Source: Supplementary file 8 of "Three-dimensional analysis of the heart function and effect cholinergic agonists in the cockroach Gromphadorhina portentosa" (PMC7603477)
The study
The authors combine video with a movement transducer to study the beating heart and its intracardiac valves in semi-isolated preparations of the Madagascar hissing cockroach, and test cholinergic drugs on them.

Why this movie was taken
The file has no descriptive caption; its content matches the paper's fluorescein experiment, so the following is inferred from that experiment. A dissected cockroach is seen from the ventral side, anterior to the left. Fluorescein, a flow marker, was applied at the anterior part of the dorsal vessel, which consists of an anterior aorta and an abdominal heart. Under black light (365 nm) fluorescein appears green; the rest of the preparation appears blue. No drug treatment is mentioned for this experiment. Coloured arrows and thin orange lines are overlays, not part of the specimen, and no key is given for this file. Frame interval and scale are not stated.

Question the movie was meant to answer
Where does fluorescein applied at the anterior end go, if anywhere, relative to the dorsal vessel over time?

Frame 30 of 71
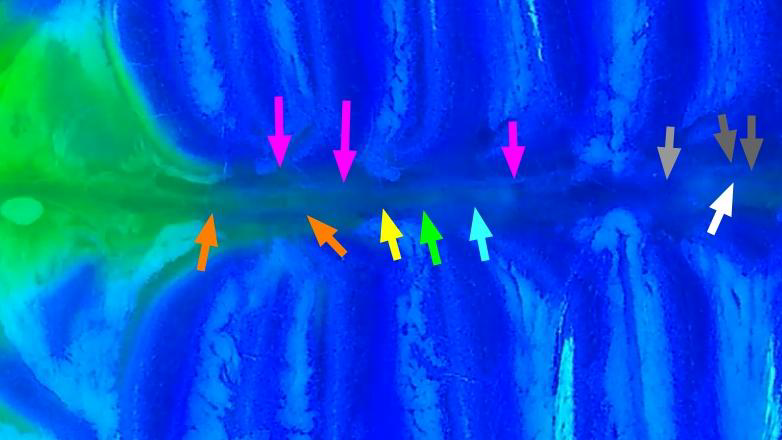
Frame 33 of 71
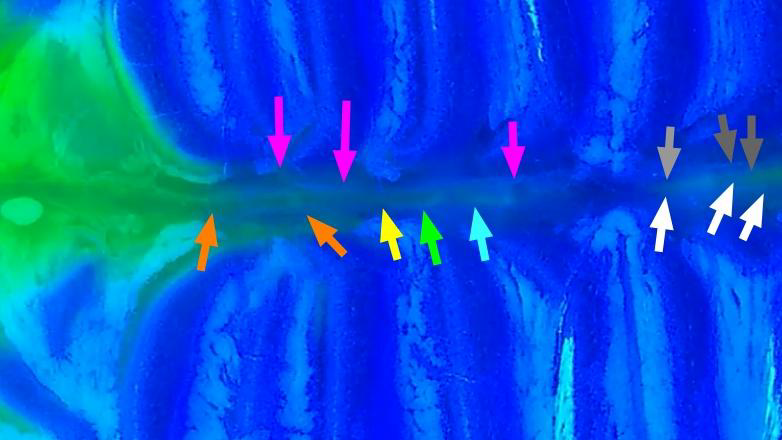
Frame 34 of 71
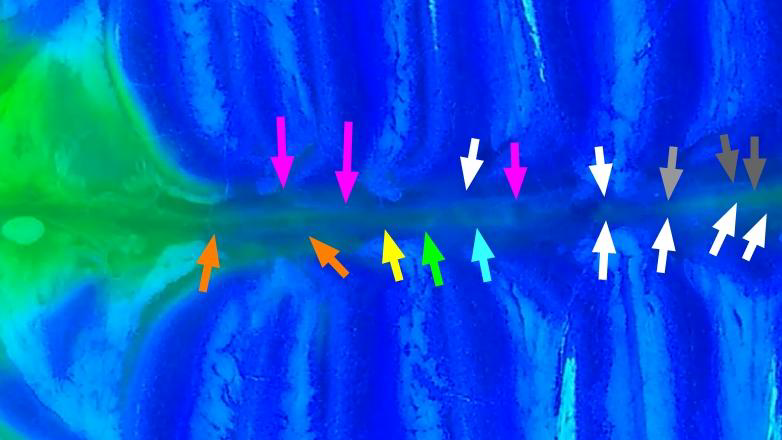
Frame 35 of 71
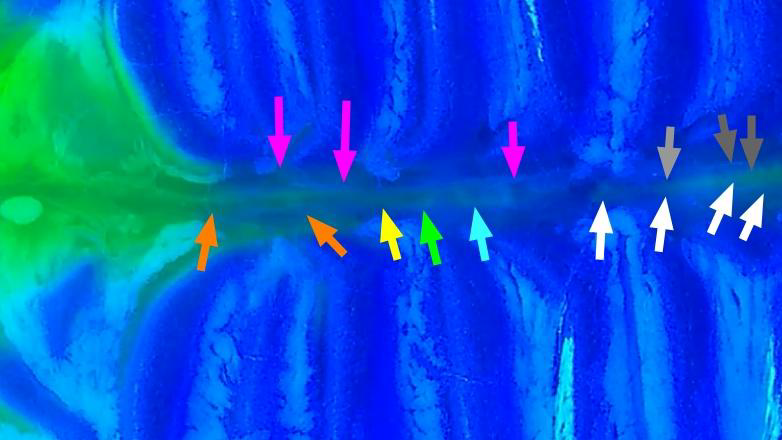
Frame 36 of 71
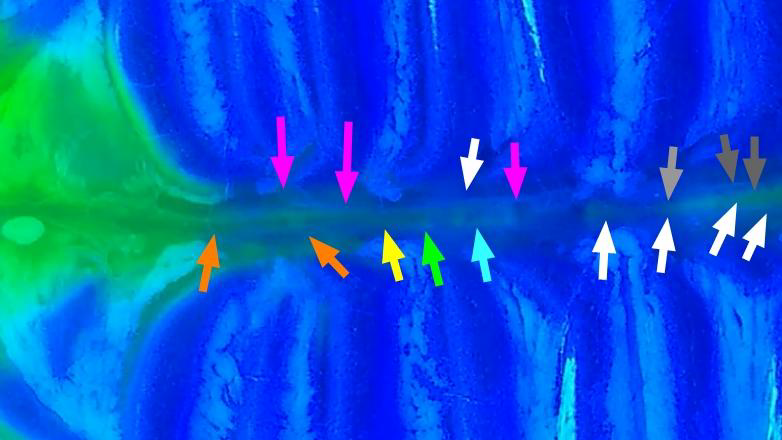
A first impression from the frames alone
Front and rear of the vessel brighten and dim in the same frames, and both dye masses extend toward the middle together. Seen: bright frames (25, 33, 53, 64, 68) and dim frames (37, 45, 65, 69) are shared by both ends, and at frame 33 both masses reach toward the undyed stretch between them. Known: a heartbeat in insects is usually a travelling wave, which would push dye one way and could show a delay between ends. Inference: the stretch may fill nearly simultaneously in diastole, with relaxing middle chambers drawing fluid from both directions, or the whole tube may widen and show a thicker dye layer. Two-ended filling would be an unusual pumping mode. The unknown frame interval could hide a fast wave.

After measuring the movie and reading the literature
Front and rear dye pulse nearly together
In one movie of a dissected cockroach, dye in the front and rear parts of the heart tube usually brightens and dims in the same video frames, which fits one ordinary heartbeat filmed too coarsely; filling of the middle from both ends is neither shown nor ruled out.

What could not be tested comes first. The file has no frame interval and no tracked particles, so neither true delay nor flow direction can be measured, and in the one comparable movie that could be tested the uniform phase did not repeat (0 of 1). The mechanism of two-ended filling is therefore undecided.

The dorsal vessel is a valved tube expected to push hemolymph forward. Here fluorescein placed at the front enters it, and a second dyed mass appears at the rear of the view. The first reader saw both brighten and dim in the same frames.

The shared pulsing is real in this one movie. After alignment and removal of frames 34-36 and 54, 4 of 5 sites follow the rear streak at zero lag, r 0.62-0.81, each p=0.0002. The agreement is incomplete: 30 to 38 of 46 frame steps go the same way at those four sites, all five sites from x 300 rearward agree in 20 of 46, and the anterior-most site agrees at chance, 25 of 46. Front and rear share the stated sign in 8 of 9 named frames, all five sites in 4 of 9. Flanking tissue and stationary dye do not share the pulses, so exposure is not the cause.

The statement that both masses extend toward the middle is weaker. A fixed threshold closes the gap, but a brightening column moves such a threshold by itself; self-normalised fronts move only 10 and 20 px at frame 33, and frames 33-36 look frozen.

The best reading is one heartbeat, nearly in phase across most of the view and undersampled: successive frames are almost uncorrelated, and the paper gives about 1.3 Hz for the beat. Whether it is simultaneous or a fast forward wave is open. The only multi-frame beat is rear-first at each end under three baselines, but the gradient over the whole front mass shrinks to near zero under one of them, and the front site's one-frame lag does not survive correction, p=0.07. Brightening without widening could mean added depth of fluid or vertical movement.

In Online Resource 6 neighbouring regions are out of phase, so the measure can see delays, and synchrony does not extend to that preparation; exposure and duplicate frames limit it.

The paper reports diastolic filling and one-way flow but no front/rear timing; Figs 1, 2 and S1a add none, and S1b rendered black. Pulsatile and oscillating flow in an insect heart is known from grasshopper microbubbles. What remains new is a count in one movie.

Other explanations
1. Two-ended filling, the middle drawing dye from both ends in diastole: about 12%. For: dye lies at both ends and the thresholded gap closes. Against: normalised fronts move little; no particle flow; absent as a uniform phase in Online Resource 6. Decisive test, beads at a known frame rate, cannot be run here.
2. Vertical movement or defocus of the vessel: about 8%, and it may contribute to the best explanation. For: brighter without wider, narrower in the rear streak. No z record accompanies this movie.
3. Lamp or exposure flicker: under 2%.
4. Editing making the synchrony: about 3%. Copied-looking frames exist, but removing 34-36 and 54 leaves r 0.62-0.81.
5. Ends one wavelength apart: unlikely in this view, because sites between are also in phase, though Online Resource 6 frames 51-98 show this pattern, with x 480-520 in phase and x 160-200 opposite.

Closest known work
Nearest: PMC7603477 (opened, the source). Same: pulsed diastolic filling with fluorescein in this preparation. What is left as new: only a count of front/rear agreement in one movie.
PMC2672055 (opened, passages): microbubbles in the grasshopper heart show pulsatile and sometimes oscillating flow with no net transport. Differs: tracked particles, no two-ended comparison.
PMC2944847 (opened, passages): mosquito heart waves run either way, with flow above 8 mm/s, so a body length takes under a second. Same: a fast event could look simultaneous at low frame rate. Differs: species, reversals.
PMC6121077 (opened, passages): mosquito heart alternates direction. Differs: alternation, not simultaneous filling.
Older cockroach work cited by the source (Miller; Sláma 2006) was not read, so near-synchronous beating may already be known.

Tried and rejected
Exposure flicker: rejected. Copied frames: removed and retested. Widening: not found. Fixed-threshold fronts as proof of two-way flow: rejected. One-frame lag of the anterior-most site: above the single-lag shift null but p=0.07 after allowing for 5 lags, so withdrawn as evidence. Delay gradient in the resolved beat: sign holds, size depends on baseline. Positive control: the ridge measure finds clear phase differences in Online Resource 6, with limits: exposure drop at frame 27, duplicated frames, 18 and 24 unique frames. Online Resource 5: no consistent lag order. The front listing for frames 1-20 stopped with an error and was not used.

